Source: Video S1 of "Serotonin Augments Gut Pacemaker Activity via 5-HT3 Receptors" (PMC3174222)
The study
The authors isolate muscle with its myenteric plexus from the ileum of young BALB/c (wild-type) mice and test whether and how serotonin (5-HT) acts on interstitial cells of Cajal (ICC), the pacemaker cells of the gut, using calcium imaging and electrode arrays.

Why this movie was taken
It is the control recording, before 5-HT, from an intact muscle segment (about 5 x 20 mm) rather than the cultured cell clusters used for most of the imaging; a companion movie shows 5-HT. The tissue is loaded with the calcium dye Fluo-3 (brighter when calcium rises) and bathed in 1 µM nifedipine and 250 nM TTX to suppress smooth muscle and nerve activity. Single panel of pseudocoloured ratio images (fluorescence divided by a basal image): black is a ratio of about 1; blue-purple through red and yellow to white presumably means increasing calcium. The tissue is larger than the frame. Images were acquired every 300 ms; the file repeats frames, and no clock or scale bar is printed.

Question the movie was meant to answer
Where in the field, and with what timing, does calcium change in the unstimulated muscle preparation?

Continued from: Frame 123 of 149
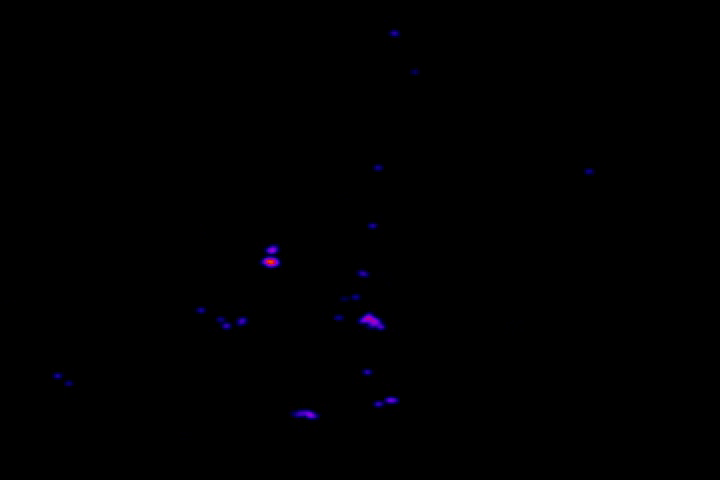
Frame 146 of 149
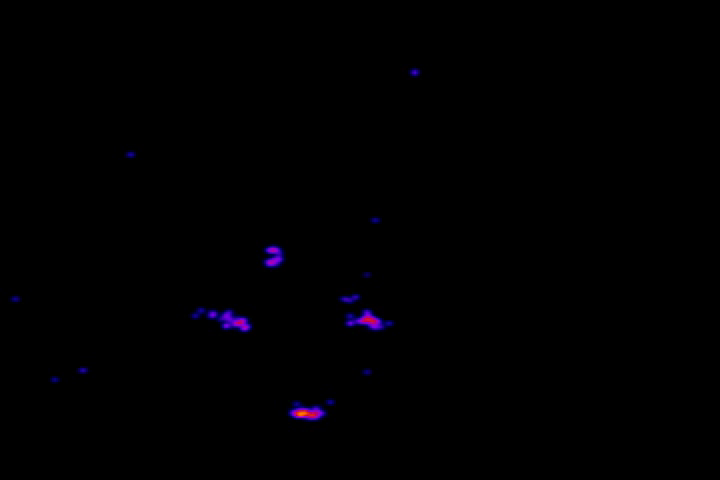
The pacemaker group resets almost completely and fires a seventh time. During clearance, the central cluster and left neighbour drop below the display floor, while the lower site and late starter each keep one faint speck. This again shows that recovery order varies between cycles. After a silent rest, all four sites are active again within one image, about 5.2 s after the sixth rise and so slightly later than in earlier cycles. A regular unstimulated rhythm is now the best-supported reading, probably driven in coupled ICC by repeated store release, SERCA refilling and IP3 receptor recovery.

The lower site is highest, then the central cluster, while the late starter is the lowest of the four and the late-phase site beside the lower cluster is absent. That pattern fits a rise or early peak before the lagging cells are fully recruited, although the upstroke itself is unresolved.

Lateral-edge sites return with the core. The lone lateral speck is still below the display floor, but it has been seen mostly during active episodes and rarely at rest, so one absence early in a rise does not exclude a link to the rhythm.

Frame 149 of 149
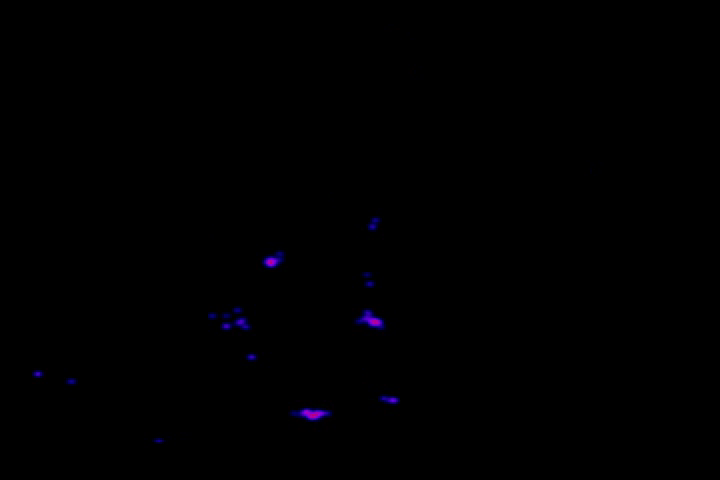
The pacemaker group passes its seventh peak, and the recording ends during clearance. The lower site stays near its peak while the central cluster and the late starter, above and left, climb further and the left neighbour barely changes. This supports my reading that the last note caught the cells before the lagging members were fully recruited, although all four reach their highest level in the same image. They then fall together, probably as SERCA uptake and extrusion overtake release in coupled ICC. This peak, like the sixth, is about a third lower than those of the second to fifth cycles; store rundown, dye loss or bleaching could cause that, and the movie cannot separate them.

The left neighbour drops to faint spots while the others keep clear cores, so a slower tail there again finds no support. The small site beside the lower cluster strengthens as that cluster falls, repeating its late phase. Upper sites strengthen around the peak, but the topmost soon vanish, so no coherent wave is resolved.

Without 5-HT, then, the same discrete sites fire rhythmically, about 12 times a minute, nearly together but with short, partly repeatable delays. ICC remain the likely source, though Fluo-3 alone cannot identify them.

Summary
ICC are known from other work to form a coupled pacemaker network in which calcium release from stores opens ANO1 channels and drives slow waves, with voltage-gated (T-type) calcium entry helping many release sites fire in synchrony (PMC7093646). With nifedipine and TTX suppressing L-type calcium entry and nerve firing, this muscle segment still produced seven calcium episodes. The first was already at or past its peak at frame 1. The others peaked near frames 24, 48, 71, 96, 120–122 and 147, about 24 frames apart. Only two of every three frames are new images, so this is about 16–17 images, or 4.9 s if each is one 300 ms acquisition: about 12 per minute. Wild-type mouse ileum under the same two drugs has an electrical period of 4.6 ± 0.6 s (PMC3790767), so ICC pacemaking is a good fit.

The same four main sites took part each time: a central cluster, its left neighbour, a lower site and a site above and left. They rose nearly together, with short delays, stayed high for only about two images (0.6–0.7 s), then fell almost to the display floor before firing again. Store release, then SERCA uptake and extrusion, probably underlie each cycle, with store refilling and receptor recovery setting the pause. The first episode was the strongest, the second to fifth were alike, and the last two were about a quarter to a third weaker. Fluo-3 cannot prove that the active cells were ICC.

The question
Without 5-HT, calcium changes at discrete, recurring sites rather than across the whole field. Four principal sites in the central and lower tissue dominate, with smaller sites toward the top, beside the lower cluster and near one lateral edge. Their timing is rhythmic and nearly synchronous: high calcium at frames 1, 23–26, 47–50, 71–74, 96–98, 120–122 and 146–148, with near silence between. Intervals between rises were 4.8, 4.8, 5.0, 4.9 and 5.2 s, so the rhythm is regular and perhaps slowing slightly.

The lower site is first to rise where onset can be seen (frames 69 and 119). The site above and left peaks one image later than the lower site in the second, third, fourth and sixth cycles, but in the same image in the fifth and seventh.

The movie answers the spatial part clearly and the overall rhythm well, given the stated image interval. Fine onset order is only partly resolved, no consistent direction of spread is found across the sites, and cell identity is not shown.

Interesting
1. The site above and left usually lags the lower site by up to one image (0.3 s). It could reflect conduction delay or slower local release; field-potential delays of a few tenths of a second across about 1 mm of ileum are known under the same drugs (PMC3790767). I am moderately confident. Faster imaging, with and without a gap-junction blocker, would test it.

2. A small site beside the lower cluster strengthens or holds as that cluster declines, in all six cycles where the peak was recorded, despite being close by. It could be a different cell type, another tissue layer or a weakly coupled ICC. The lag is likely; its cause is unknown. GCaMP in Kit-expressing cells, followed by Kit and neuronal or glial staining, could identify it.

3. Sites fire together across tissue that appears silent. Coupled cells between them may carry voltage with little calcium release, or may be poorly loaded, out of focus or below the display floor. The gaps are clear; their meaning is uncertain. Unthresholded images with simultaneous voltage imaging would help.

4. The transients weaken late in about 30 s of recording while the rhythm continues. Store rundown, dye loss or bleaching are all possible. Raw fluorescence, or a calcium-insensitive dye alongside, would separate them.

